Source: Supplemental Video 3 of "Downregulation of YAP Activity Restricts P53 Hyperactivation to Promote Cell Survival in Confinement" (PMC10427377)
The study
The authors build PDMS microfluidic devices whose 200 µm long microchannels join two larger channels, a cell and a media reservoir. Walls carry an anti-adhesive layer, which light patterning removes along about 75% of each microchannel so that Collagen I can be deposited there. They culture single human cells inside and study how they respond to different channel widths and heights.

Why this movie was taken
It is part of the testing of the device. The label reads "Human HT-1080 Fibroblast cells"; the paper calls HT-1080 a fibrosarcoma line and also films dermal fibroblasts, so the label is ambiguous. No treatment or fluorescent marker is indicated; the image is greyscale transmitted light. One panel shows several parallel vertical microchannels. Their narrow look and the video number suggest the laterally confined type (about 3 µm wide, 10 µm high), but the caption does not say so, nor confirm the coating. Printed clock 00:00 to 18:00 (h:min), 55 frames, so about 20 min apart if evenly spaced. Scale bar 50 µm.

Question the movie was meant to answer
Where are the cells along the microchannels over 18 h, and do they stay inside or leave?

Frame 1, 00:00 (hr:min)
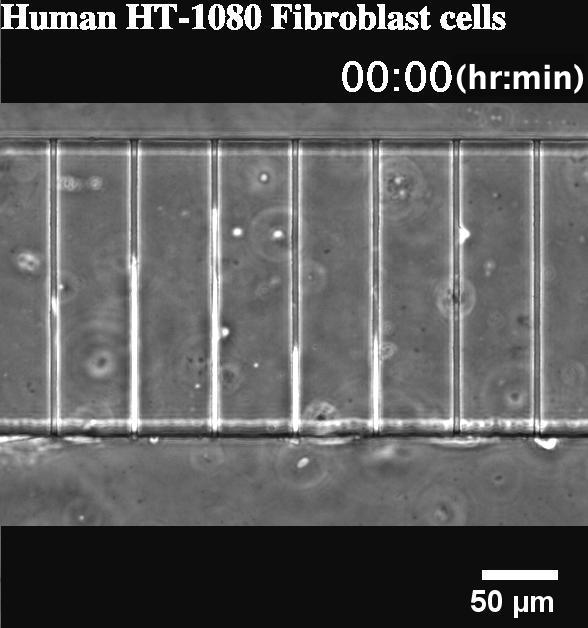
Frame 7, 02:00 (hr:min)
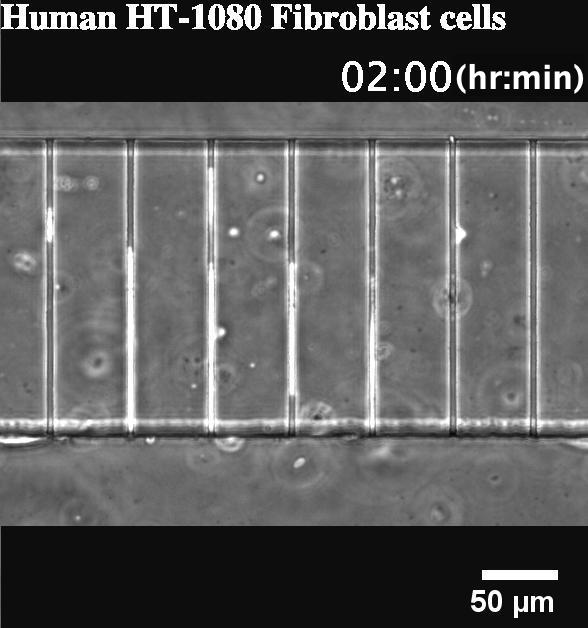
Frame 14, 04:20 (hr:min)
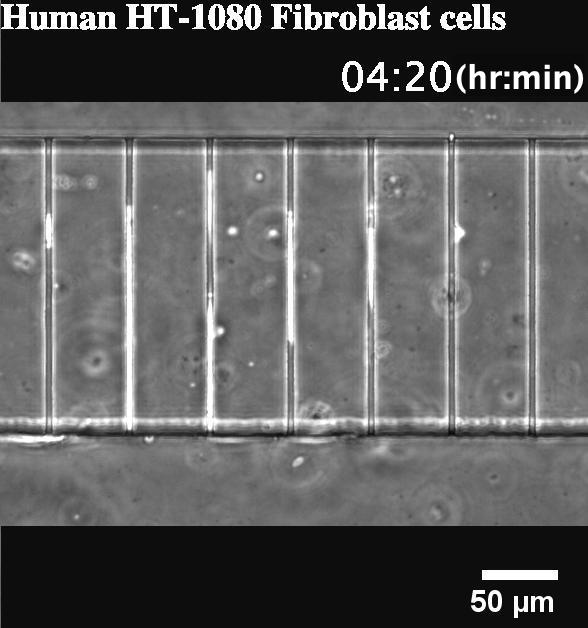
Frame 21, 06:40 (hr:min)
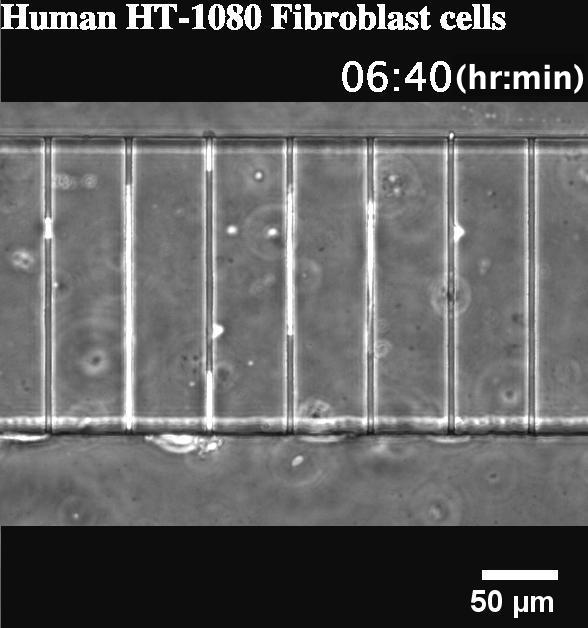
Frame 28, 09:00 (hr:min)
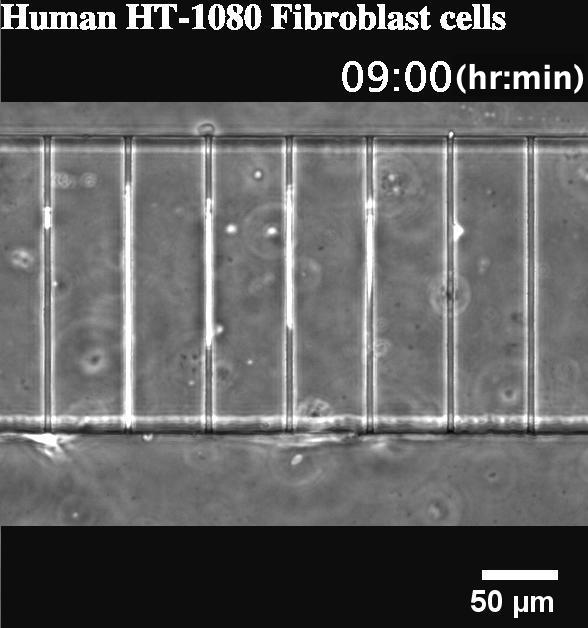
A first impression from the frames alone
The cell that leaves may be a piece torn off a confined cell (a cytoplast) and not a whole cell. Frames: a column of roughly 150 to 160 µm looks continuous until about 01:20. It then thins, shows tapering strands facing each other across a gap (02:00 to 04:20), and separates. The front piece shortens to about 20 µm and emerges as a body about 10 µm across, while the remaining column settles near 95 to 100 µm, a normal length for its neighbours. Inference: if the channel is about 3 by 10 µm, which is not confirmed, a filled 20 µm column is about 600 µm³ and a 10 µm sphere about 520 µm³. The two match each other, but a filled 85 to 100 µm neighbour would be about 2,500 to 3,000 µm³. Established: elongated cells under confinement can tear off fragments without a nucleus, and such fragments can crawl. The only clear escape would then not be a cell escaping, which bears directly on the movie's question. The notes mention a fragment but argue for two cells and contact repulsion.

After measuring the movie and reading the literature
Small body leaves channel: fragment or second cell?
In one of five occupied narrow channels a small, shape-changing body separated from a longer column and stayed at the far exit for about eight hours, but a weak spot between the two was already there in the first frame, so the movie cannot say whether it was torn off a cell or was a second, small cell.

The test that would decide this, a nuclear label, does not exist for this movie, so whether the escaping body is a fragment cannot be told. What can be checked is the sequence on which the tearing argument rests, and much of it does not hold. All of this concerns one event, in 1 of 5 occupied channels.

The separation and exit are real. In channel 3 a short front body and a long rear column part between frames 14 and 16, leaving channel as dark as an empty one. The front body is outside the far mouth from 06:40 and changes shape there until 14:40.

But the column had a weak spot from the start. At time zero it shows two bright segments, 36 and 105 µm, with tapers facing each other. The gap is near-empty at frame 8 and filled again at frame 9, as two bodies touching and parting would do. The front body averages 34.5 µm and shortens only as it leaves. The rear column draws back until 38 µm is inside, a blebby mass sits at the near mouth, and a column then re-extends into the channel. Its early length was cut off by the reservoir, so lengths cannot be balanced. Later it is about 97 µm, a neighbour's full length, without the front piece.

Several measurements go the other way. The bridge is clearly brighter than empty in 11 of the first 13 frames, and only 1 of 13 has a near-empty run. Beads lie along a strand at frame 15. The front body is about a third of a neighbour's length, and channel 2 holds an apparently single column of 134-140 µm, long enough to contain both pieces. Many core pixels are saturated, so brightness cannot weigh the bridge. The exit body's measured width does not separate it from whole rounded cells.

I therefore favour two bodies present before filming at about 0.55, with tearing on film at about 0.3.

In Video 1, in one wider channel, a cell leaves behind 24-33 µm of tail, which separates, contracts and persists to 20 h. Pieces are shed in this device, but that one is a tail and does not leave. The sampled frames of Video 2 show neither.

The paper cites the videos for entrapment and analyses only channels with individual cells. Figs 2 and 3 and the supplement legends found by keyword do not report the event; the supplement's figure pages were not viewed. The nearest opened paper describes whole cells breaking from columns in channels.

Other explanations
(a) Fragment torn off the rear cell during filming, about 0.3. For: the bridge in 11 of 13 frames, the beads, the final break between frames 15 and 16; small size (34 µm x 3 x 10 is about 1,000 µm³ against about 2,500-2,900 for channel 4, only if the inferred dimensions hold and the channel is filled); a single cell of about 131 µm is not impossible, as channel 2 holds an apparently single 134-140 µm column at frames 47-55; tail shedding in Video 1. Against: a weak spot at time zero, opening and refilling at frames 8-9.
(b) Daughters of a recent division, about 0.07. For: the paper plots roughly 18% of laterally confined HT-1080 cells dividing over 18 h (read from Fig. 3a). Against: very unequal lengths, no rounding on film before the split.
(c) Dying cell or apoptotic body: overlaps the best reading. For: dark-bright changes; a small piece in channel 1 (12-22 µm) becomes beaded. Against: 8 h of shape change.
(d) Display artefact, about 0.03: 29-69% of core pixels are saturated, so brightness cannot weigh the bridge, but the 72 µm empty gap is real.

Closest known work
Nearest opened: PMC12410839 (passages): cancer cells breaking from strands in microchannels, mostly as single cells. Same: a leading body parts from a column in a channel. Differs: whole cells in collective invasion. What is left as new is only the possibility, untested, that the leaving body has no nucleus.
PMC13419584 (opened, passages): motile anuclear neutrophil cytoplasts in lung capillaries. Same: anuclear motile bodies in confinement. Differs: neutrophils, linked to nuclear remodelling and not tearing.
PMC12867410 (opened): review of the nucleus in confined migration; my keywords found nothing on tearing.
PMC10695941 and PMC5161303 (abstract openings only): contact inhibition of locomotion on one-dimensional tracks, closest to the two-cell reading.
PMC7617726 (abstract opening only): migrasomes left on retraction fibres; like the Video 1 remnant in origin, not (general knowledge) in size.
PMC4267229 (not available): recalled as cells shattering in confinement without DOCK8; a lead only.

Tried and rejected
Size of the exit body against whole rounded cells: widths at 30% of peak are 17-19 µm (3 exit-body frames) and 17-25 µm (3 measurements in Video 2), so they do not separate; this test gives no support to the fragment. Halo peak to peak is about 10.5 µm against about 18 µm for one attached rounded cell, but focus and contrast differ, so it was not used. Threshold areas of the exit body (35-140 µm², frames 22-45) include halo; later ones measure the drifting wall and are discarded. Full-width thread check: wall registration poor (error 41-48 grey), so weak. First rounded-cell crops missed their targets, redone in a check. Volume matching rejected: saturated core, inferred channel size, wrong front-piece length in the claim. Searches on cytofission and tether fragments found nothing relevant.

